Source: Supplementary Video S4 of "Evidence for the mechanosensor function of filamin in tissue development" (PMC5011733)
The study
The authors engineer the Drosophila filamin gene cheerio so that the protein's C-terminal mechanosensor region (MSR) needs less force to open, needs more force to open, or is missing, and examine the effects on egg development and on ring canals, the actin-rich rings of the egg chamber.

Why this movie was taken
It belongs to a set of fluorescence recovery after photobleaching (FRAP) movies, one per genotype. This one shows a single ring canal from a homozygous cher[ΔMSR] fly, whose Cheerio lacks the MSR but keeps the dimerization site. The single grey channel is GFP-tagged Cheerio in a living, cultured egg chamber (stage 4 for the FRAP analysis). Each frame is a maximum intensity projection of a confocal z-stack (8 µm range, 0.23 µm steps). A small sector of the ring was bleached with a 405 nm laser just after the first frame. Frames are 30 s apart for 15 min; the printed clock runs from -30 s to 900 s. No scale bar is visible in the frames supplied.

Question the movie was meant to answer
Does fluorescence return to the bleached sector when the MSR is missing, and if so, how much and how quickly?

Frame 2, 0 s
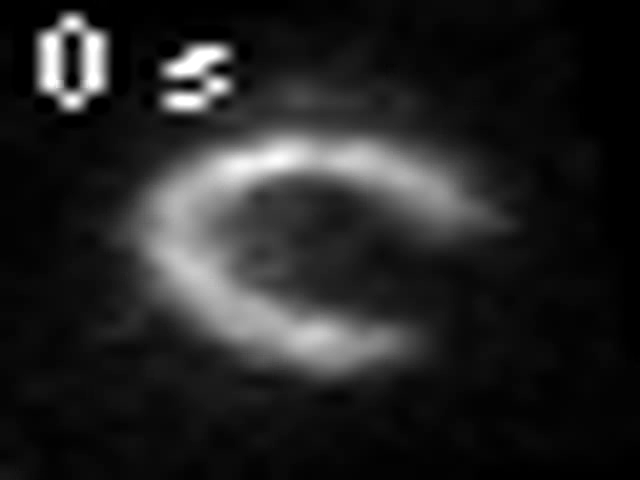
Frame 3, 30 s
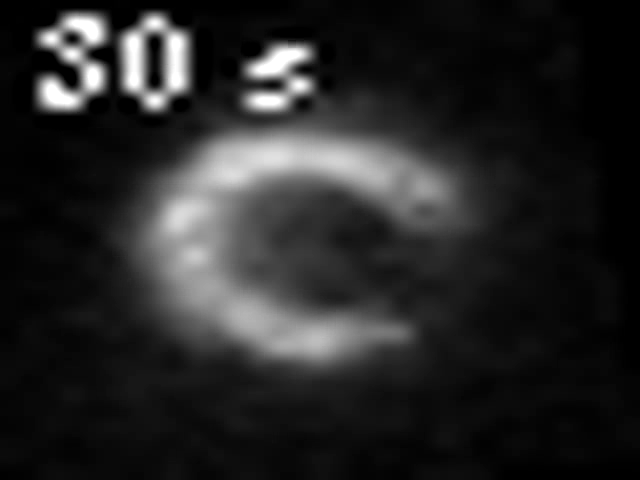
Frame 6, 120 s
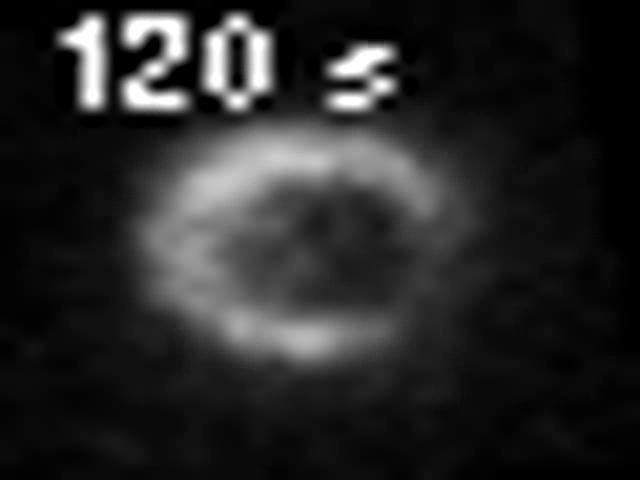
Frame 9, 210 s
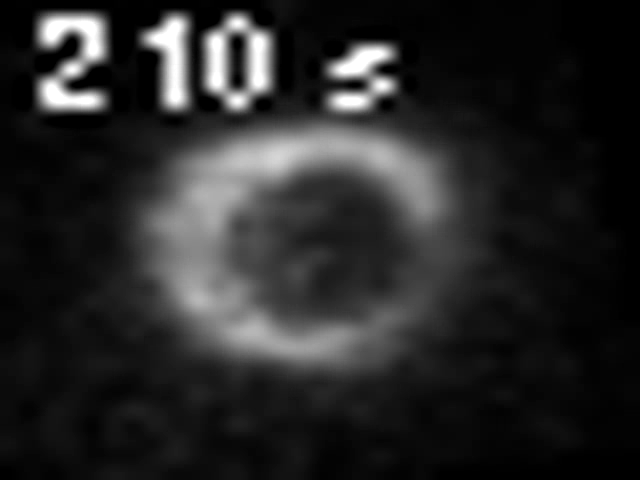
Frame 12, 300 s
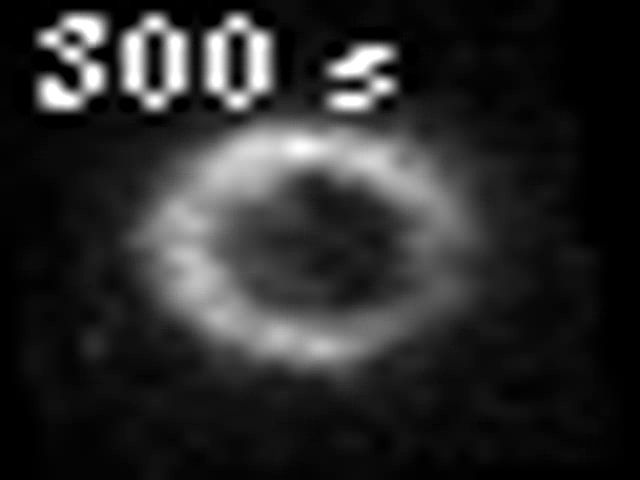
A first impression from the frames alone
Removing the MSR leaves Cheerio in the rim but makes it more exchangeable than in the companion canals. Seen: this Cheerio forms a complete ring with a dim surrounding cytoplasm, yet about 70-75% of the lost signal returns. The notes give roughly 20-25% for a normal MSR, 10% for the easily opened MSR and 50-55% for the MSR that resists opening. Inference: accumulation and residence time appear separable. Actin binding and dimerization may be enough to place Cheerio in the rim, while an open MSR adds the contacts that hold it there. There is one canal per genotype, and bleached lengths differ.

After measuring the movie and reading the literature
Filamin lacking its force sensor exchanges faster
In one filmed ring, filamin without its force-sensing region refills a bleached gap by about two thirds in 15 minutes, well above the one ring with normal filamin, but the source paper already plots this from 15 rings per genotype, where the hard-to-open version refills even more.

The claim that ΔMSR filamin exchanges more than every companion fails on the best evidence. The paper's 15-canal curves put the hard-to-open (closed) protein first, then ΔMSR, WT and open, with immobile fractions of 0.121, 0.295 and 0.507 for the first three. In the movies, one canal each, ΔMSR looks highest, but overlaps closed when the reference rim is varied: 0.58-0.88 against 0.43-0.62. The closed movie is clipped in its reference rim before bleaching, and a modest correction (true sector/rim ratio 0.7) would make the two equal. Its gap is also more than twice as long in movie pixels.

The narrower observation holds. The ΔMSR protein forms a complete ring, and its bleached gap is largely filled at 900 s. Normalised to unbleached rim, recovery is 0.65-0.70, against 0.16-0.21 for WT and 0.02-0.06 for open, so ΔMSR is clearly above 2 of 3 companions. Gap lengths are similar among these three in movie pixels (97, 105, 102), and at matched distance from the gap edge ΔMSR still recovers 0.67-0.76, WT 0.21-0.26 and open 0.00-0.17. Filling from the flanks is therefore an unlikely cause of the difference from WT.

Other points count against precision. Frames 17 and 18 are one image under two clock labels. The ΔMSR rim stays at 0.95 while WT falls to 0.51, and its unbleached sectors are uneven after bleaching. Even in the published fits, the WT-ΔMSR difference in immobile fraction is only about 1.75 combined standard errors by my arithmetic, although the plotted curves are well separated.

The interpretation is largely the authors' own. They report normal early localization, visible in Fig. 2c, propose that the MSR regulates dynamics rather than localization, and suggest that closed and ΔMSR proteins are held by other regions, presumably the actin-binding domain. The cause is untested: no MSR partner was removed. The further step, that actin binding and dimerization suffice for placement, is not shown. Fig. 1e keeps Ig20-21 in ΔMSR, though a later paper lists ΔIg14-21, and filamin with a non-functional actin-binding domain is said still to reach the canal. Smaller mutant canals at stage 4 leave altered ring structure possible.

Verdict: real for ΔMSR above WT and open, in stage 4 canals only, already plotted and explained in the source paper; overstated for closed. Little is left as new.

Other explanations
(1) Narrow gap filled from its flanks. Against, for WT and open: gap length in pixels is similar (97 against 105 and 102) and recovery at matched distance from the gap edge is still higher. For, against closed: the closed gap is over twice as long, although the edge-matched values still differ (0.67-0.76 against 0.48-0.50). About 5% as cause of ΔMSR > WT, 25% contribution to ΔMSR > closed.
(2) Display faults. Clipping in closed could remove the ΔMSR-closed difference: about 40% contribution. Not enough for ΔMSR > WT: under 5%. Per-frame gain cancels in the ratio; the duplicated frame affects one mid-curve point.
(3) Canal-to-canal variation: about 80% as a contributor to ΔMSR > closed, since 15 canals reverse the order; under 5% for ΔMSR > WT.
(4) Larger soluble pool or expression. Fig. S2 shows bands for all alleles and the authors call levels comparable, but nothing is quantified; about 10%.
(5) Altered ring actin in the mutant. Markers are detected early (Fig. S4), but stage 4 canals are significantly smaller in all mutants (Fig. 2d) and actin turnover was not measured; about 15%.

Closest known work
PMC5011733 (opened; source) is the nearest: same observation, comparison, separation of localization from dynamics, and explanation. It differs only in ranking closed, not ΔMSR, first. Nothing biological is left as new; what remains is a note that the example movies reverse that order and that one frame is repeated.
PMC11221683 (opened, passages only): same alleles in flight muscle, mutant filamins at Z-discs; no match for FRAP or recovery. It lists ΔIg14-21-GFP as an allele described in the source paper, whereas Fig. 1e of the source draws Ig20-21 as kept; the exact deletion is unresolved.
PMC13225219 (opened, passages only): closed MSR in cellularization, authors suggest partial function; no ring-canal FRAP seen.
PMC5521747 and PMC10164935 (not opened, abstracts only): Z-disc domain functions and an MSR-dependent partner of human filamin A.

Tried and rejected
Recovery without rim normalisation gives WT 0.02, open -0.06, closed 0.33, ΔMSR 0.63; not used because the rim dims differently between movies. Lumen as background drives bleached values negative in most variants but keeps the order. Single-canal exponential fits hit their bounds for WT and open, so no half-times are claimed. My first report suggested ΔMSR lacks Ig20-21; Fig. 1e contradicts this, so it is now left unresolved. Searches for other FRAP of MSR-deleted filamin found none beyond the source, within PMC titles and abstracts only.

